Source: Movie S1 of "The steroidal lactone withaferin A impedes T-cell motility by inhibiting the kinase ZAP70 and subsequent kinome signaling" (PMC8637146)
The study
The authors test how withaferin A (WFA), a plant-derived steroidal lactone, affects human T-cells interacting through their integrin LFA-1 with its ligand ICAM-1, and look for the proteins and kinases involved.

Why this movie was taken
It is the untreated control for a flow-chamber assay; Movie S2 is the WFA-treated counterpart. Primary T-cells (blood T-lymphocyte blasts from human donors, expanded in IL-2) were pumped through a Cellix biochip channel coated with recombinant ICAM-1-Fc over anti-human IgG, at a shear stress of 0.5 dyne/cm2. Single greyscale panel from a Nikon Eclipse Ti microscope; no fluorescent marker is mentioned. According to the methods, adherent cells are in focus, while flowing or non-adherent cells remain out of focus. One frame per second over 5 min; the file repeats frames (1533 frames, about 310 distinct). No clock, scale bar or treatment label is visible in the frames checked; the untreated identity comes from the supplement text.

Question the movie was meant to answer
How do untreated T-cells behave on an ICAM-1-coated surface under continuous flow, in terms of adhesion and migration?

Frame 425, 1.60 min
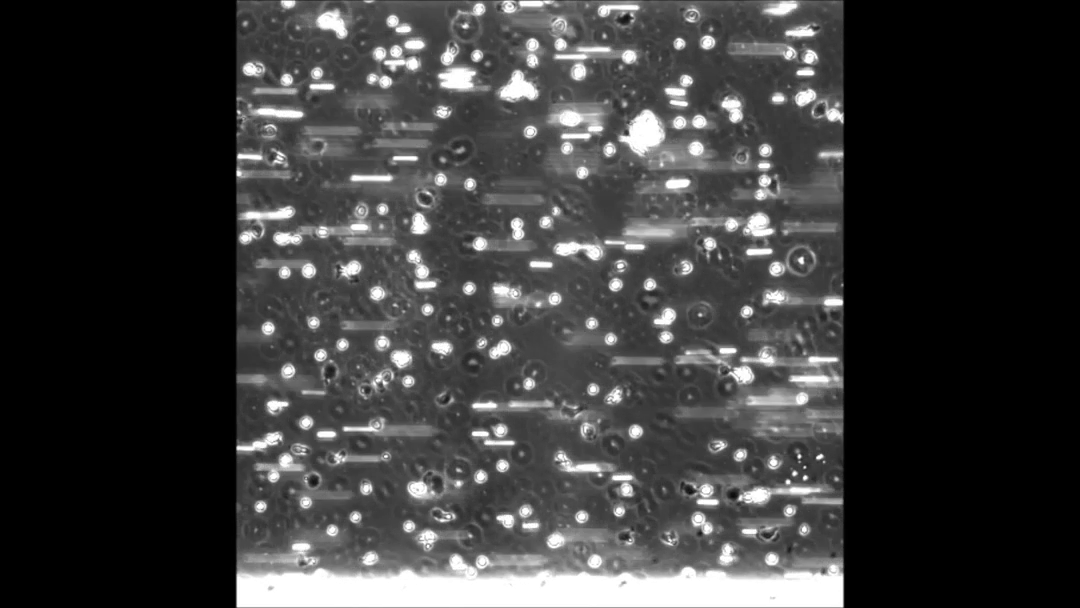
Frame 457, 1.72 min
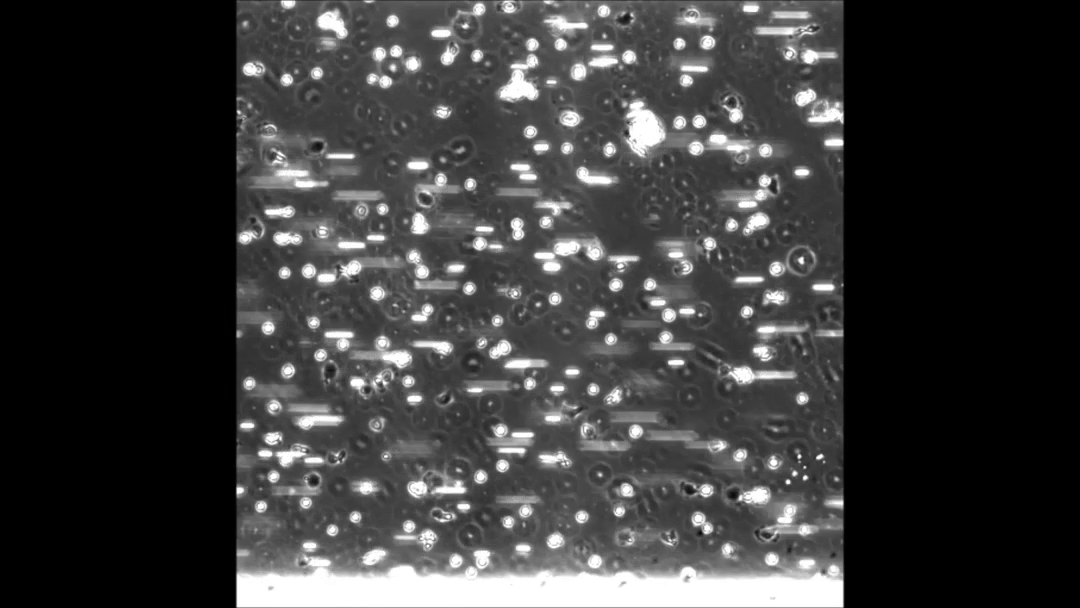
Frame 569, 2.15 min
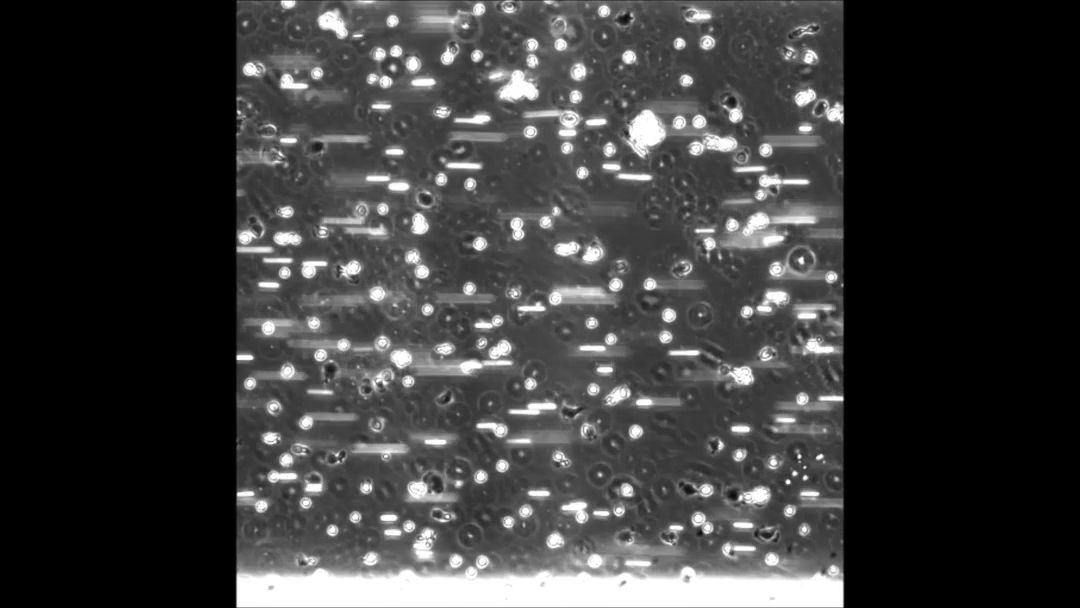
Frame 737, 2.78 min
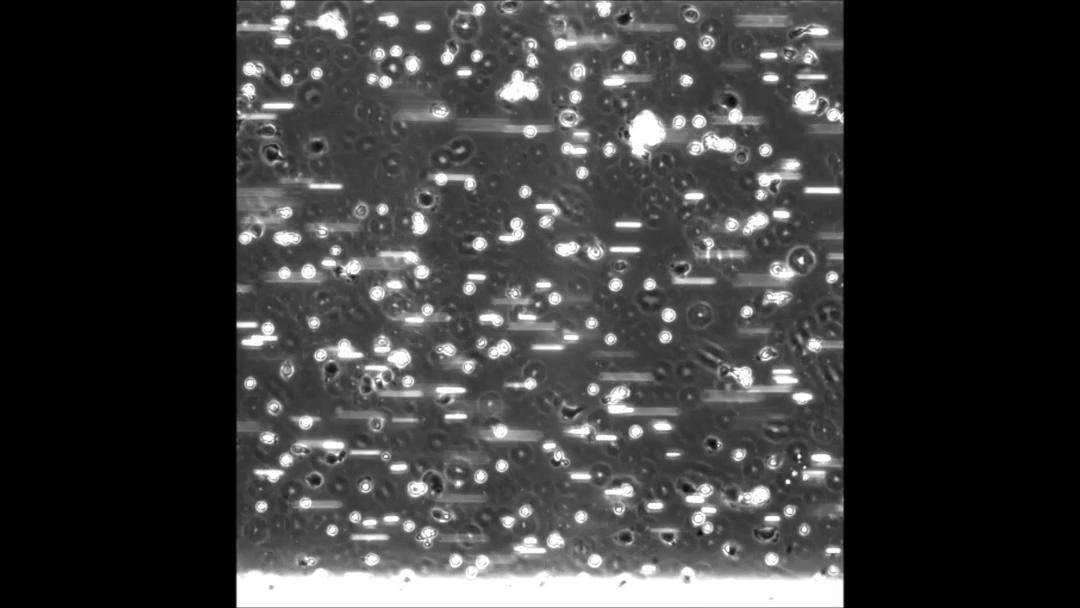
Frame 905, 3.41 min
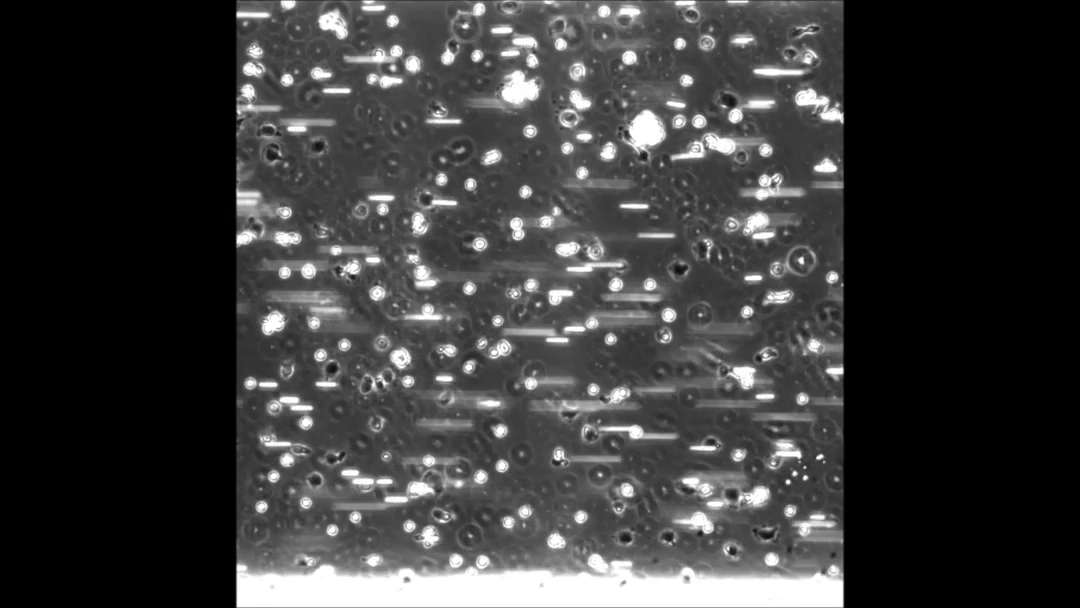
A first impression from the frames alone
Cells that turn dark creep the same way along the flow axis, leftward, while round neighbours do not move. Seen: on the close-ups, about five of eight darkening cells end roughly half a cell diameter or more to the left of where they started. They include the large dark cell right of centre, the one up and to its right (which also drops slightly), the low right-hand cell, and the pointed cell below centre; the cell that darkens beside a round one right of centre shifts less. Two or three others do not shift clearly, and one moves slightly right. About eight round cells among them keep their places for five minutes. The large dark cell moves gradually between about 1.6 and 4 min and then nearly stops. The summary said no directional preference was established; this hints at one. Inference: earlier notes treat the right as downstream. If that is correct, the creep is against drag, which passive dragging or dying cells would not produce. Established: T-cells on ICAM-1 can crawl upstream under flow, usually faster than this. The movie may show its onset, or only lamellipodia spreading on the upstream side and shifting the centroid. The cells are few and were measured by eye.

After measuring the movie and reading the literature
Flattening T cells shift slightly against the flow
In one movie of T cells caught from flow on an ICAM-1 surface, 18 of 24 cells that flattened and turned dark ended slightly upstream of where they were first seen, and as a group they showed no further net movement once dark.

What is missing comes first. There is one untreated movie, with no flow reversal, no LFA-1 block and no view of the contact area. The cause of what follows is untested.

T cells pumped over ICAM-1 first stick as bright round bodies. Some then flatten, lose their bright rim and turn dark. The first reader saw darkening cells end to the left of where they began while round neighbours stayed, and asked whether left was upstream.

It is. Moving cells reappear about 360 pixels to the right one frame later, with no comparable peak on the left, and the WFA movie gives the same direction. Fixed marks drift by less than 0.2 pixel.

The shift is real in this movie but modest. Of 24 darkening cells with a clear origin, 18 ended upstream, 4 downstream and 2 stayed within a pixel (median -2.8 pixels, about a quarter of a cell; p=0.016), with no bias across the flow. Without exclusions it is 19 against 6 of 27 (p=0.03). An automatic tracker found 13 against 3 of 28, with 12 hardly moving, while 33 round tracks centred on zero. Six of the 19 large shifts were mainly across the flow.

The word creep fits only a few cells. The displacement accompanies rim loss; once dark, the group shows no net movement (mean -0.08 pixel, 27 cells), though single cells still move either way. The reader's large cell behaves as described, its front advancing for about four minutes and then halting.

I prefer upstream-biased spreading through LFA-1. A test made for this report weakens it: a foot growing upstream before the body moves was measured in only 4 of 21 cells, and the left edge did not advance significantly while bodies were bright (p=0.32). Over the whole course it did (p=0.009). The edge masks fail in crowded spots, so this test cannot exclude early protrusion. The main rival is mechanical: drag may hold the round body downstream of its first anchor, and flattening on that anchor then looks like an upstream move. It remains open.

The WFA movie cannot test direction, because only one tracked cell darkens there; it is also brighter.

The paper counts adherent cells under flow and plots only that; Fig. 7 and the supplement show no flow data. Upstream migration of T cells on ICAM-1 is well known; the nearest paper tracks it from spreading onwards. What remains new is a small upstream bias during the flattening step itself. Reversing or pausing the flow while imaging the contact area would decide.

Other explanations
1) Anchor and lever arm (about 0.35): drag holds the round body downstream of its first attachment, so flattening on that anchor moves the image upstream, then stops. Fits the sign, the timing and the rarity of foot-first cells. Against: foot-first cases in 4 of 21, and 10 of 24 cells that did not end upstream. Not excluded. 2) Optical offset between a tall bright and a flat dark cell (about 0.05): some cells darken with under 1 px shift, some go right; no dependence on position. 3) Chance or selection in a small hand list (about 0.08): tracker has the same sign, but on overlapping cells. 4) Stage drift (below 0.01): excluded. 5) Downstream dragging with flow right to left (below 0.01): excluded. 6) Dying cells (about 0.01): would not predict upstream bias; viability not imaged. Note the 10 non-upstream cells of 24 are 4 downstream, 2 unmoved and the remainder none: 18+4+2=24, so strictly 6 cells did not end upstream.

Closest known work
Nearest opened: PMC6527389 (keyword passages): human CD4 T cells perfused at 100 s^-1 arrest on ICAM-1 surfaces (with P-selectin) and mostly migrate upstream, tracked from the time of spreading, phase contrast. Same: cell type, ligand, capture from flow, direction. Left as new: only the small upstream bias within the rim-loss step, without net crawling afterwards. PMC10651737 (review, keyword passages): LFA-1-dependent upstream migration, front lamellipod pinned, raised tail as a passive wind vane; passages read do not describe first flattening. PMC13741953 (keyword passages): KG-1a cells crawl upstream with broad lamellipodia; post-arrest spreading not measured in passages read. PMC5741619 (opened, a check, returned references only; abstract from search): marginal zone B cells move up flow via LFA-1/ICAM-1. PMC3552278 (Valignat 2013) was not available and could already describe this step.

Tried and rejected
Stage drift. Flow right to left. Landing streaks as flow gauge: uninformative in S1. Position-dependent optical shift. Net crawling after darkening: not found. General foot-first protrusion: not shown, 4 of 21 cells; an earlier draft worded this too widely. Dark-blob detectors too strict (11) or too loose (62), so a hand list plus tracker were used. S2 blob totals are mostly static rings. Searches found no direct report of upstream-biased first spreading.

